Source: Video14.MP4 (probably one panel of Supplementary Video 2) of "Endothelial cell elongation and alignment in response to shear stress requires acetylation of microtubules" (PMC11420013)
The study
The authors culture human endothelial cells, still or under laminar shear stress, perturb microtubules or their acetylation with drugs or CRISPR, and examine cell shape and alignment.

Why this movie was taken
Live imaging of EB3-GFP was used to check microtubule activity under each treatment. Cells were transfected with EB3-GFP (green), a marker of microtubule growth and polarity. One panel, one main cell, spinning disk confocal. The treatment is not labelled and is unsure: the set includes DMSO control, tubacin (HDAC6 inhibitor), 5z-7-oxozeaenol (TAK1 inhibitor), and loss of HDAC6 or aTAT1, each without flow or after 48 h of laminar flow. Methods state one image every 2 s for 2 min, denoised; this file has 55 frames and no printed clock. Scale bar 20 µm.

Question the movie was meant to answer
How does the EB3-GFP signal behave over time in this cell, and in which directions, if any, does it move?

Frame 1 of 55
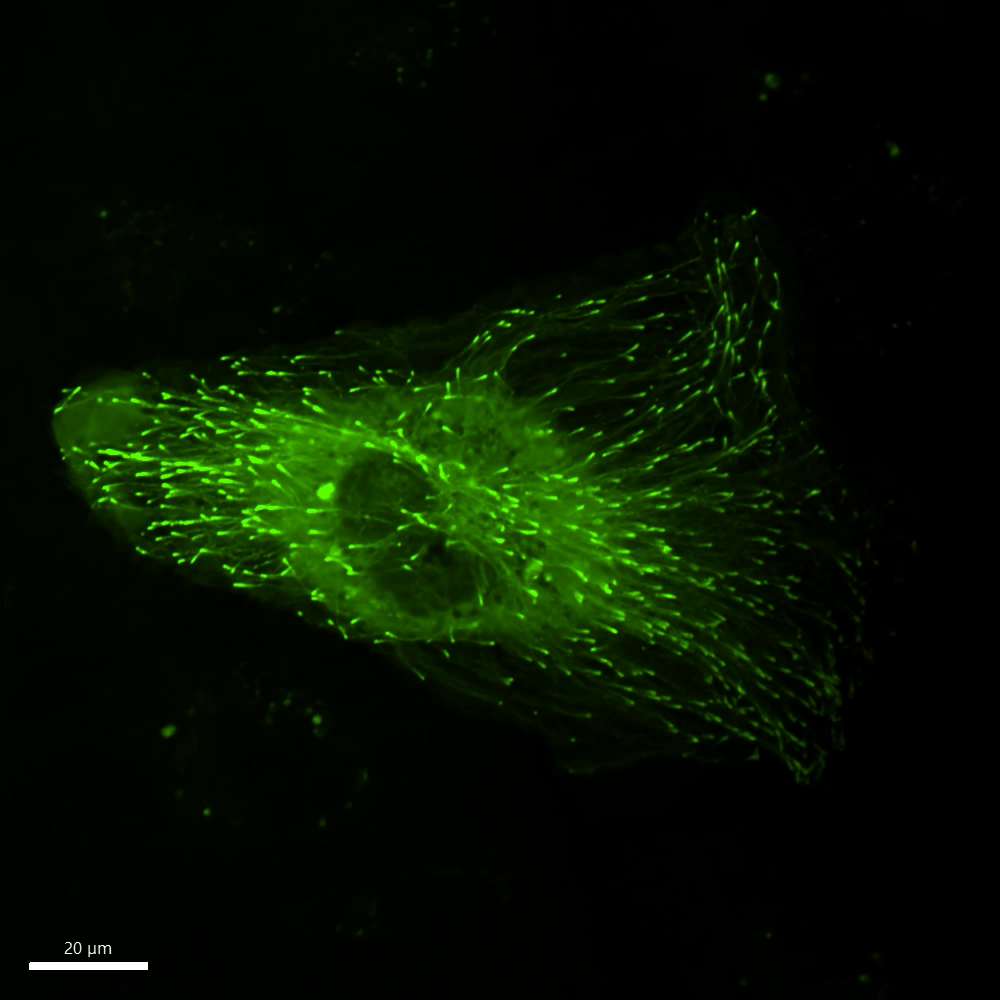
This endothelial cell is building microtubules in every part of its cytoplasm, and the polarity of the network can be read from EB3-GFP. EB3 binds the GTP-tubulin-rich cap at a growing plus end and leaves as the lattice behind matures, so each growing end normally carries a comet, bright in front and fading behind, that is lost when growth stops. The movie asks whether this growth persists, and in which directions, under a treatment that may alter tubulin acetylation or flow exposure; the panel does not say which.

Hundreds of comets are present, so many ends are growing at once. They radiate from the region around the nucleus, which shows as two adjoining darker areas that exclude much of the EB3-GFP. Most have their bright heads toward the cell margin, both in the narrow end and in the broad fan opposite, implying outward plus ends, although one frame cannot show movement. In the fan's upper corner, comets turn to run parallel to the edge, most of them well inside it, so something in the cytoplasm, such as actin bundles or older microtubules, probably guides them there rather than the cortex alone. Faint filaments trail many comets, suggesting that some EB3-GFP also decorates the lattice, as happens with overexpression. The diffuse perinuclear signal is probably soluble EB3-GFP in thicker cytoplasm. The cell is elongated and asymmetric, but that alone does not reveal flow or treatment.

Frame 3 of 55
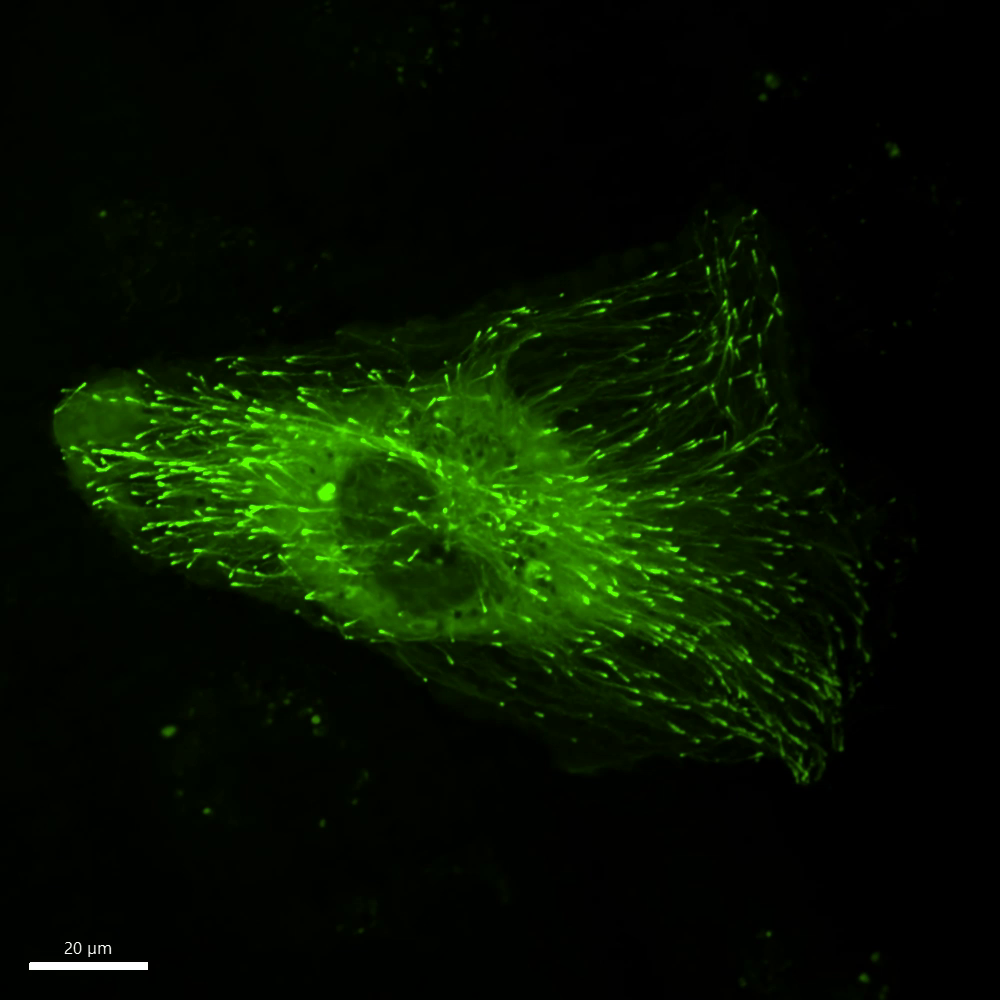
Microtubule plus ends are growing outward from the cell centre toward both ends of the cell. The polarity inferred from comet shape now has movement to support it. Along the lower flank, well-separated EB3-GFP comets advance toward the broad margin, while those along the sides of the narrow end move the opposite way, toward its tip. The clearest comets move about 0.7 to 1.3 µm over two intervals, or roughly 0.2 to 0.3 µm/s if frames are 2 s apart. That fits EB3 comets in other cultured cells (about 14 µm/min in HT1080 cells, PMC8606533), so neither growth speed nor direction identifies the treatment.

EB3-GFP near the broad margin roughly doubles in brightness while the narrow end hardly changes. Immobile debris outside the cell on that side brightens too, so this is an imaging change and not a rise in growth.

The bright heads lead and the dim trails follow the same paths, as expected if EB3 keeps binding fresh GTP-tubulin and leaves the older lattice. At the extreme lower corner of the fan the cluster barely advances, probably because ends pause or turn over at the cortex. The bright body beside the nucleus stays put, so it is probably an EB3-GFP aggregate, not a growing end.

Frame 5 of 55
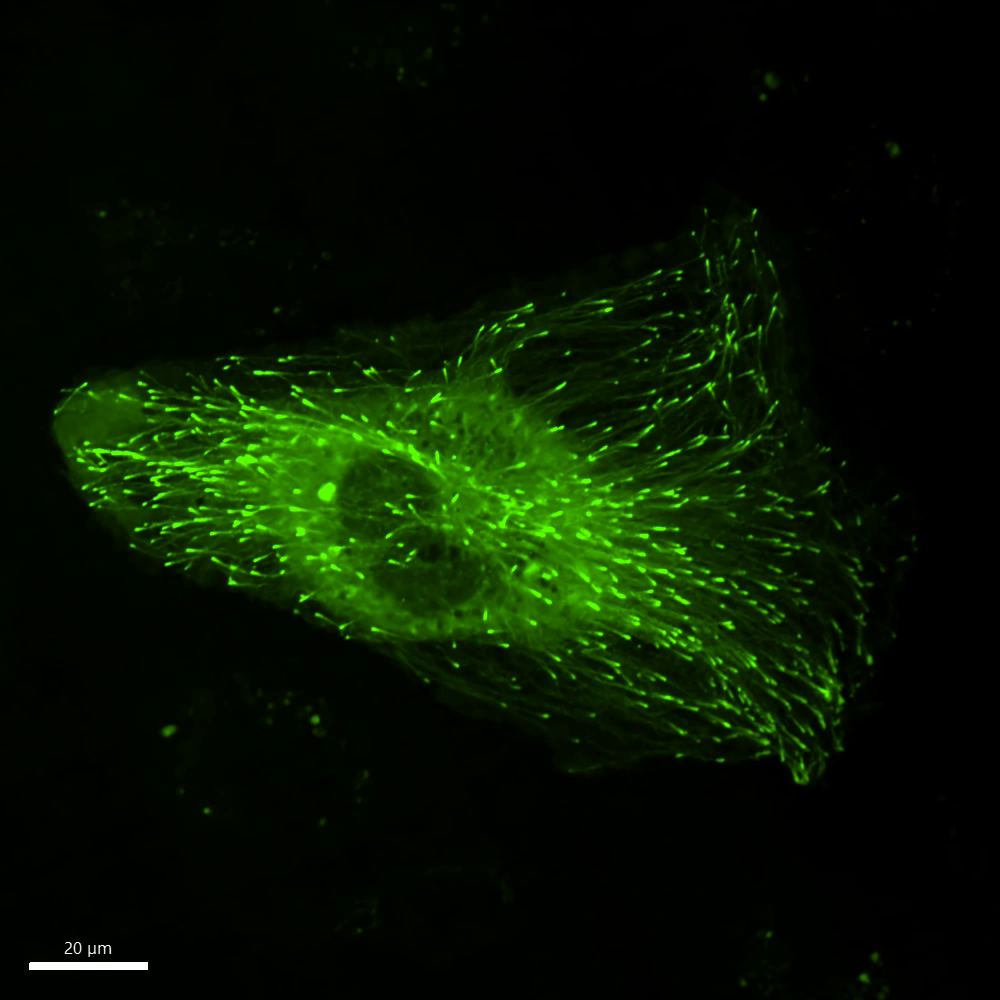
The microtubule plus ends keep growing outward at an apparently steady pace, and the network's organisation does not visibly change. Isolated EB3-GFP comets along the lower flank move roughly 1 µm toward the broad margin, and those on the lower side of the narrow end move a similar distance toward its tip. Growth is therefore comparable in the two arms. The narrow arm holds about as many comets as before, so new growth is probably replacing ends that stop. The fan appears to gain comets, but its signal and the debris beyond it are still brightening together, so dim ends already there are probably becoming visible.

Margin ends behave differently: the outermost comets at both corners of the fan hardly advance. In other cells EB proteins leave fully stalled ends within seconds, so these ends may be growing slowly against the cortex, or new arrivals may be replacing lost ones. Overexpressed EB3 could also linger.

Comets pass between and over the two dark nuclear areas, so this cell may have a lobed nucleus or two nuclei.

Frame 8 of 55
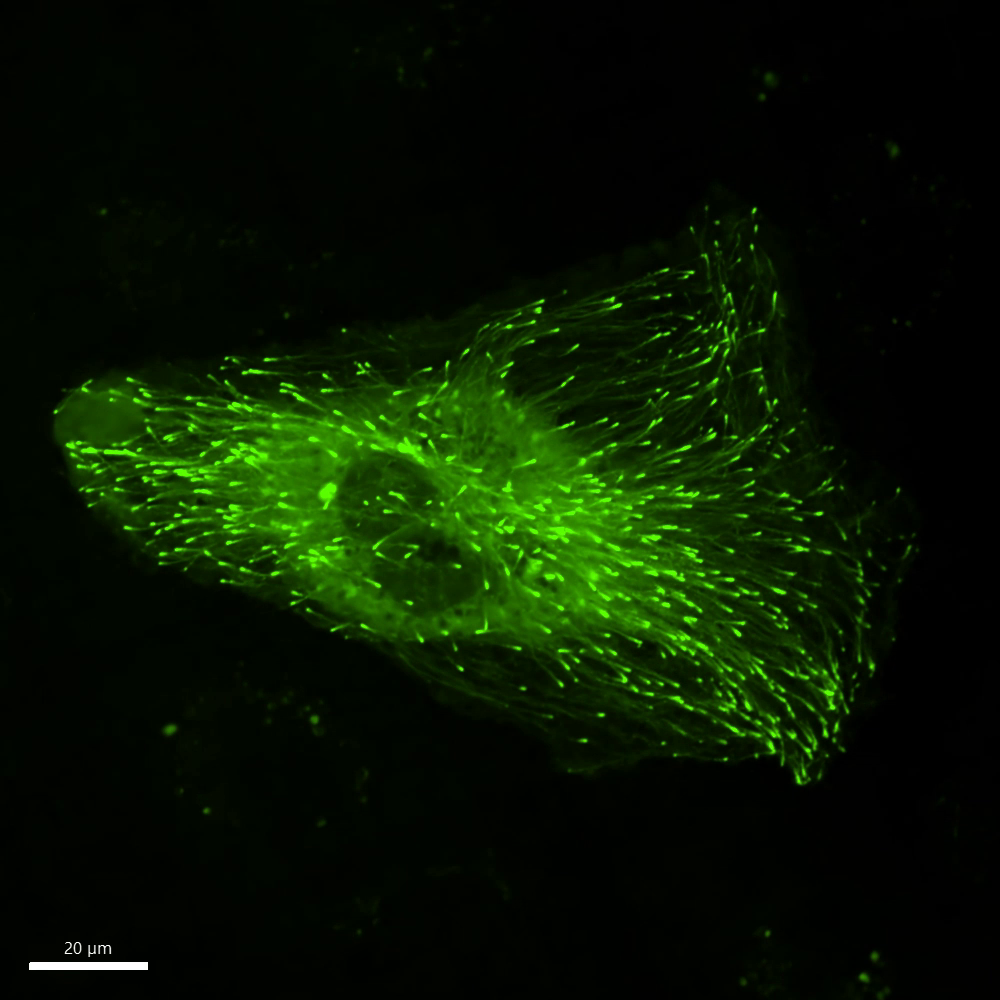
Microtubule growth remains steady and predominantly outward, with no sign of slowing or reversal. Separated EB3-GFP comets in the upper and lower parts of the fan advance roughly 1.4 µm toward the broad margin in three intervals. That is about 0.24 µm/s at 2 s per frame, within the earlier range, so tubulin addition at these ends is probably proceeding at a similar rate. The outer fan is still brightening because of the imaging, so the extra comets now seen along the broad margin do not show new growth there.

A minority of ends do not follow the long axis. Beside the lower nuclear area, a comet grows across the cell toward the near flank, and another follows a similar direction. Other short, curved comets lie over the nuclear areas at varied angles. These ends probably belong to microtubules bending around the nucleus, or to ones nucleated away from the main organising centre, for example at the Golgi. The array is therefore strongly biased toward the two ends of the cell, but not exclusively so. The outermost ends at the fan's corners still barely advance.

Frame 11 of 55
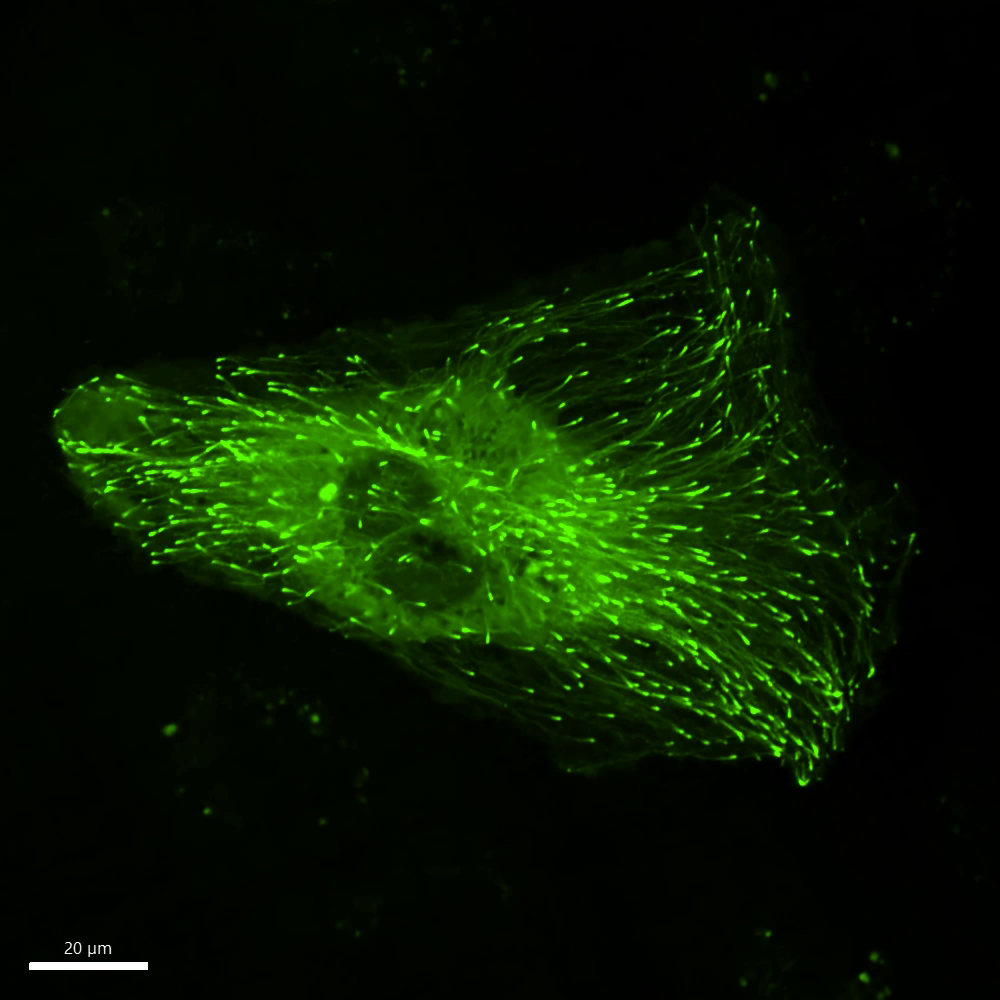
Microtubule plus ends keep adding tubulin outward in both arms of the cell. Isolated EB3-GFP comets in the upper fan move about 1.5 to 2 µm toward the broad margin, and some along the narrow end advance a similar distance toward its tip. At 2 s per frame this is about 0.25 to 0.3 µm/s, within the earlier range. The comets stay compact and dense, so the capped ends show no general loss that would suggest widespread catastrophe.

The crosswise growth noted earlier persists: below the nuclear areas, one comet approaches the near flank over 1 to 1.5 µm instead of turning along the long axis. Several short comets remain over the nuclear areas, so the microtubules above or below the nucleus also grow.

At the fan's lower corner, comets still barely advance, and the outermost signal now looks hooked. Ends there are probably bending against the cortex, though overlapping ends could give the same shape.

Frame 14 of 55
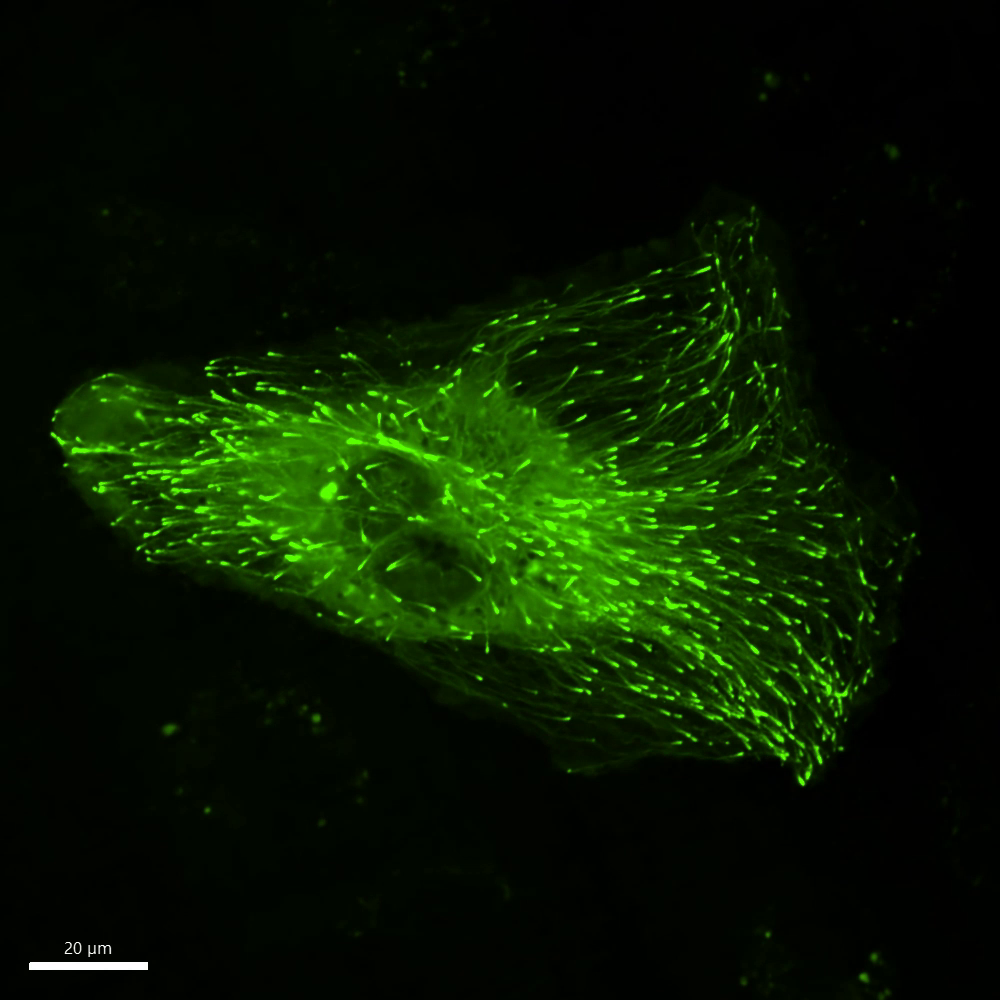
Microtubule growth stays outward and matched in the two arms. EB3-GFP comets on the upper side of the narrow end advance about 1.7 to 1.9 µm toward its tip, and a comparable distance is covered by an isolated comet on the fan's lower flank. At 2 s per frame this is about 0.3 µm/s, so there is still no sign of slowing.

Growth over the nuclear region is now easier to read. Over the lower nuclear area, two comets diverge, one curving toward the fan and one toward the narrow end, each by roughly 2 to 2.5 µm. Their microtubules therefore have opposite polarity locally, probably bending over the nuclear surface from different origins. The crosswise comet also keeps approaching the near flank, by about 1.7 µm.

The hooked signal at the fan's lower corner is now more compact, which weakens my reading of ends bending there; overlapping ends fit as well. Several margin signals still barely move, so continued growth inside the cell contrasts with restrained ends at its edge.

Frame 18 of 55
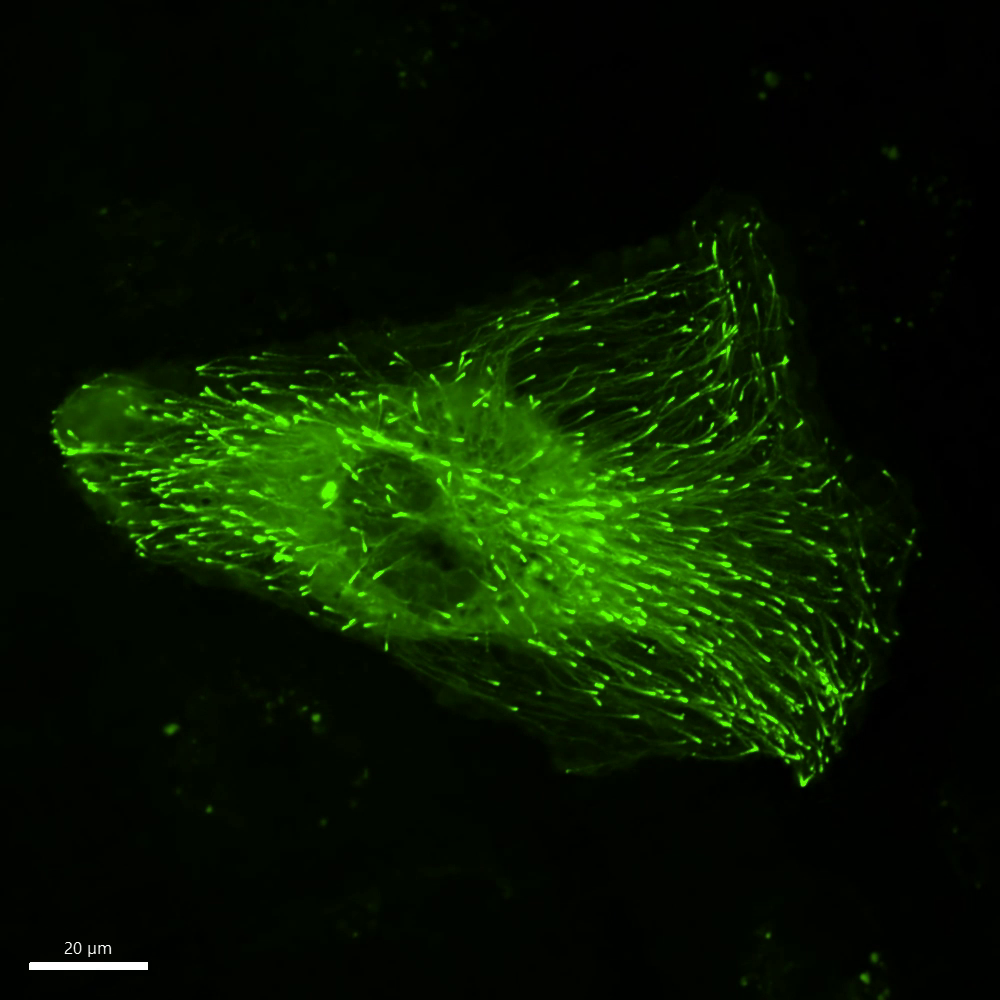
Microtubule growth is still persistent and outward inside the cell, while some ends near its limits seem to stop. Isolated EB3-GFP comets in the lower fan and along the upper side of the narrow end advance roughly 2 to 3 µm in opposite directions. Over about 8 s, this is about 0.25 to 0.35 µm/s, so growth has not slowed overall. The diverging comets over the lower nuclear area also keep separating.

Other ends lose ground. At the fan's upper corner, the outermost comet is gone, leaving signals slightly farther inside; that end probably lost its cap by pausing or switching to shortening, though it could have left the focal plane. The crosswise comet below the nuclear area barely moves and then dims, but another nearer the narrow end still creeps toward the flank.

A bright band beside the upper nuclear area persists while comets elsewhere move on, probably because several ends overlap along closely packed microtubules, or because EB3-GFP coats their lattice.

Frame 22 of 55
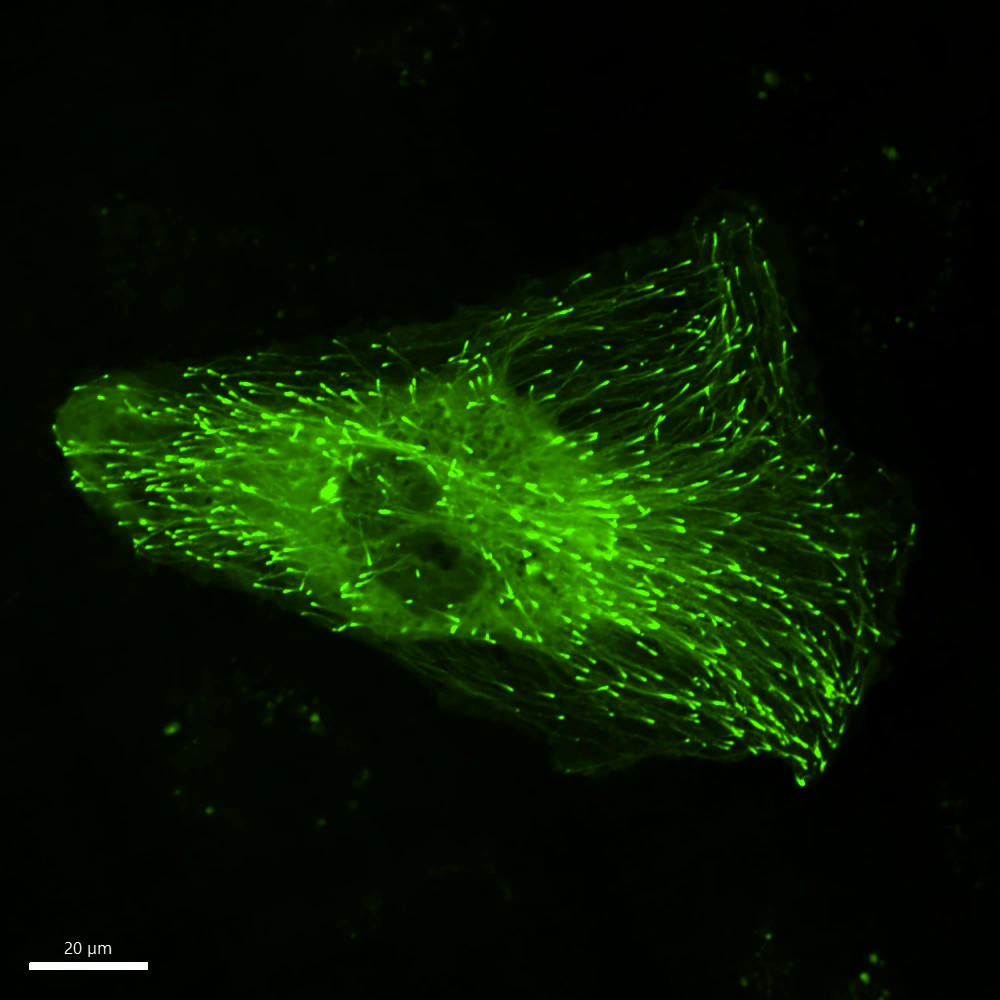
Microtubule growth continues outward at a matched pace in both arms, while individual ends come and go. Isolated EB3-GFP comets at the upper edge of the fan advance about 2.5 µm toward the broad margin, and those along the upper side of the narrow end move 2 to 2.8 µm toward its tip. At 2 s per frame this is about 0.25 to 0.35 µm/s, as before.

Turnover is visible in the crosswise minority. Beside the lower nuclear area, a comet grows nearly 3 µm toward the near flank, while an earlier one at that flank fades out, probably because its end lost its cap near the cortex. A small spot also appears over the lower nuclear area and hardly moves; it could be a newly growing end, or one tilted along the optical axis or entering focus.

Several outermost comets along the broad margin have gone too, but the bright cluster at the fan's lower corner persists, so ends are not restrained equally along the edge.

